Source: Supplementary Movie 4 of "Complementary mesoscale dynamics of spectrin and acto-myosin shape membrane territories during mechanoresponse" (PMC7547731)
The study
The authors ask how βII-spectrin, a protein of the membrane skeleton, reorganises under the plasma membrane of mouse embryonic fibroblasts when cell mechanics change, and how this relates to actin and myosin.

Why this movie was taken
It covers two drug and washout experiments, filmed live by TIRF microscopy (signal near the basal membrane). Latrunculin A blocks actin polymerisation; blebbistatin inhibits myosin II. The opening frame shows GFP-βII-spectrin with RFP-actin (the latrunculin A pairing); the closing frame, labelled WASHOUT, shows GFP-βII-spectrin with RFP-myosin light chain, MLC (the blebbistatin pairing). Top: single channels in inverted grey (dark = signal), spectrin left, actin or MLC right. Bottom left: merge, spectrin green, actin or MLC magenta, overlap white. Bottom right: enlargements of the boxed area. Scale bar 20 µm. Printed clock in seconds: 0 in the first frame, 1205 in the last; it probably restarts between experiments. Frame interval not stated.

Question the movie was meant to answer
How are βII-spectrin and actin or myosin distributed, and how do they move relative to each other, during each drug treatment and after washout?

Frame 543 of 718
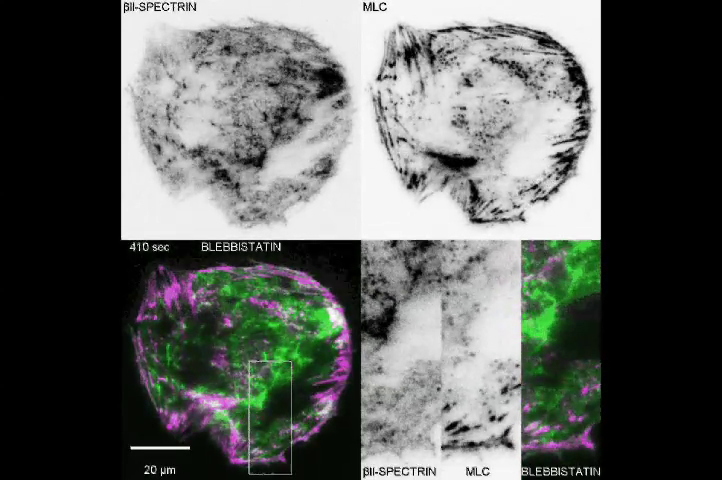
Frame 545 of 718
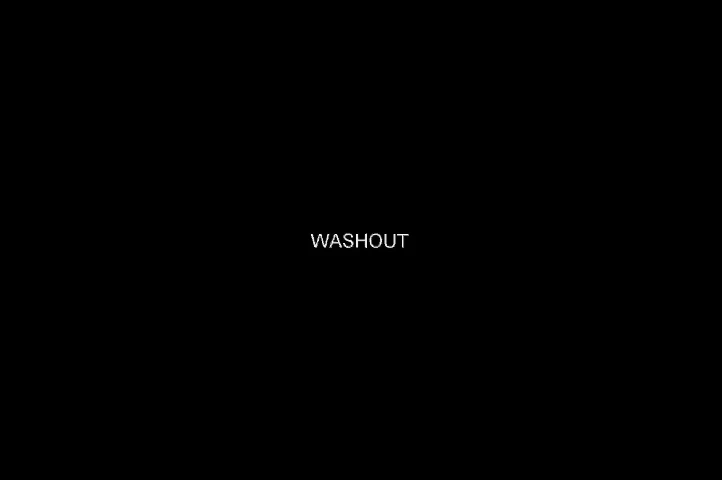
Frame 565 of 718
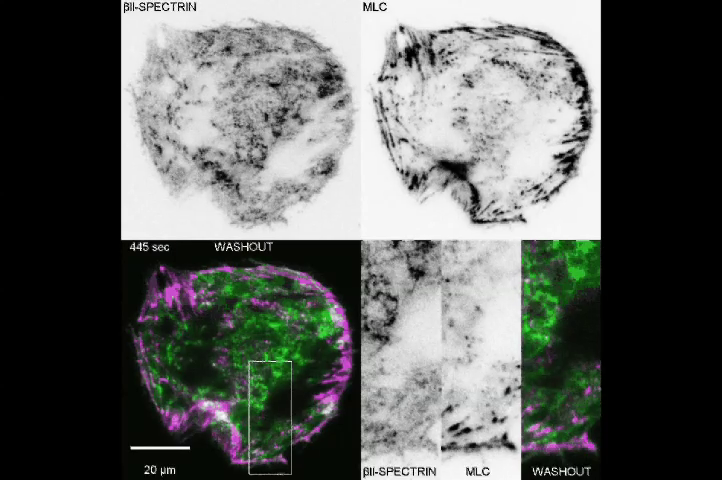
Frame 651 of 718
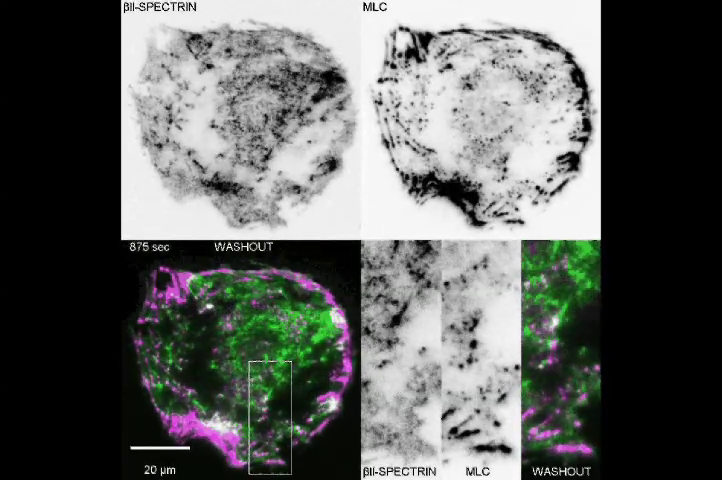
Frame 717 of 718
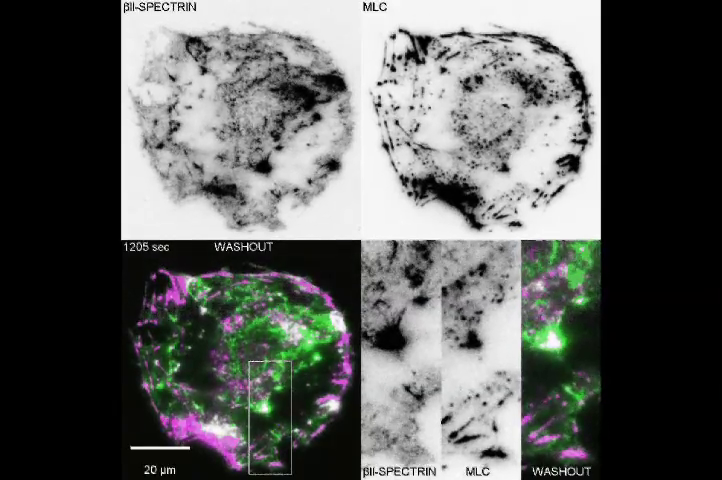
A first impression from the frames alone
Spectrin condenses at the dome tip with little MLC under blebbistatin, and an MLC-cored spectrin node later forms at nearly the same place. Seen: between about 110 and 410 s, under blebbistatin, the dome tip becomes spectrin-dense while the enlarged MLC view shows only sparse puncta, mostly to one side. After washout the tip loosens. MLC puncta then gather, and by about 1105 s a dense spectrin node surrounds a compact MLC core at almost the same position. Inference: the site may be set before local myosin accumulates, by geometry, an anchor or a membrane fold, with myosin recruited to or amplifying it. That would complicate a simple model in which myosin gathers spectrin. Alternatives are tension transmitted from distant myosin, membrane height, and unlabelled endogenous myosin.

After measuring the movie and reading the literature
Spectrin clumps twice at one membrane corner
In one fibroblast the membrane-skeleton protein spectrin thickened at one corner of its meshwork while a myosin-blocking drug was on and little labelled myosin was there, thinned again, and after the drug was washed out thickened at almost the same spot behind gathering myosin; nothing measured shows that the spot was chosen in advance, and the cause of the first thickening is unknown.

Limits first. This is one site in the only cell filmed with MLC through drug and washout. There is no membrane marker, vehicle control or raw data, and my tests of a recurring site and of edge recoil came out against both.

The observation itself holds. Under blebbistatin, spectrin at the dome tip rises from 1.74 to 2.40 cell means, mostly between 150 and 190 s, while MLC in the same 2 µm disk does not rise. Membrane height alone would have raised both. The tip returns to baseline after the medium change, partly through a whole-cell drop in both channels. MLC puncta then gather, spectrin follows 90-180 s later, and a spectrin node with an MLC core forms. The two spectrin peaks lie 0.7 µm apart at onset and 2.4 µm at the end.

The inference that the site is set before myosin is not supported. The enlargement hides a large MLC condensate assembling 7-14 µm away, and tip, rim and hole all begin to change within 150-200 s. No spectrin excess survives between the events. In washout myosin leads, as the published kymograph of this node shows (Fig. 4f). Maps of spectrin gain in the two phases do not agree (r = -0.06), and only one of six strong drug-gain sites has a washout-gain site within 5 µm, a match that chance allows (rough P = 0.33).

My own first reading, that the mesh edge recoils towards distant myosin, also weakened. The tip edge does retreat about 3 µm, but most of the spectrin rise comes before most of the retreat. Around the hole, retreat does not predict gain (21 rays, rho -0.17 and -0.14), nor does MLC gain. The rings around the tip show no matching loss, and tip spectrin is about 20 s ahead of the nearest MLC spot. That ray test is noisy and has no positive control. The cause of the drug-phase gain is therefore open: recoil, residual contraction by incompletely blocked or photodegraded drug, or a local response to the drug.

I keep the modest claim: two separate condensations at a mesh edge that was dense throughout (about 65%). The paper already shows the washout node, and its Supp. Fig. 4C shows local spectrin gain under blebbistatin in another cell; Fig. 9 VII gives a related rule for retreating edges. What remains unreported is the shared position and the missing local MLC gain, in one cell. Interest is low.

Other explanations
1. Site pre-set by geometry, anchor or fold, with myosin then recruited (about 8%). FOR: onsets 0.7 µm apart, 1 site in 1 cell. AGAINST: no spectrin excess survives between events; MLC leads; maps of gain in the two phases do not agree (r = -0.06, rotation null 0.01 ± 0.06); of the six strongest drug-gain sites only this one lies within 5 µm of a strong washout-gain site (others 5.8-16 µm), and one such match is unremarkable (rough P = 0.33 within 4.2 µm).
2. Compaction at a retreating edge, as the paper describes at the cell margin (about 25% for the drug event). FOR: 3 µm retreat at the tip; Fig. 2g, Fig. 9 VII. AGAINST: ray test and timing.
3. Residual myosin contraction, the drug being incomplete or degraded by light (about 35% as contributor). FOR: MLC bundles condense under the drug; blebbistatin photodegrades at 480 nm; drug Methods give 10 µM (dose for this movie not separately stated). AGAINST: no direct test; MLC gain and spectrin gain are unrelated around the hole (rho = -0.18 and 0.02).
4. Drug-induced local spectrin rise independent of local force (about 20%). FOR: Supp. Fig. 4C shows local spectrin gains under blebbistatin alone. Not separable here.
5. Membrane height or focus (about 10%). AGAINST: MLC at the tip does not rise with spectrin. A membrane marker is missing.
6. Unlabelled endogenous myosin: not testable here.

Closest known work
PMC7547731 (source, opened) is nearest: the same washout node, and local spectrin gain under blebbistatin alone (Supp. Fig. 4C). Left as new: only that, in 1 cell, a drug-phase gain with no local MLC gain and the later MLC-led node fall within 0.7-2.4 µm.
PMC11231315 (same group, 2024, opened): blebbistatin dissipates spectrin clusters over hours; washout abruptly raises cluster area. Same: washout response. Differs: its drug effect is opposite in sign and much slower than the early gain here; no shared position in the passages read.
PMC11928055 (model, opened in part): myosin force and membrane mechanics rearrange spectrin; no such event in the passages read.
PMC4886532 (opened): blebbistatin photodegradation; bears on residual contraction only.
PMC10328500 (search abstract only): myosin II and βH-spectrin compete in fly discs; different spectrin and tissue.

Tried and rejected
Recoil or compaction of the mesh edge as the general cause of the drug-phase gain: tested on 21 rays around the hole, no relation; lowered. The same rays in washout also show no relation between retreat and spectrin gain (24 rays, rho = -0.18, p 0.39) nor a significant one with MLC gain (rho 0.24, p 0.26), so the ray test lacks a positive control and is weak evidence.
TV-L1 optical flow: erratic, unused. Recurring-site map test: null, while the same maps detect spectrin-MLC co-gain (r = 0.61 drug, 0.44 washout). Hole area: threshold leaks. Fixed tip disk exaggerates the MLC lead in washout (25% at 555 s against 835 s); node-centred disk used. Chance of positional match: rough uniform null only.
Cannot be run here: membrane marker, vehicle control, photostable inhibitor, other cells, raw data.

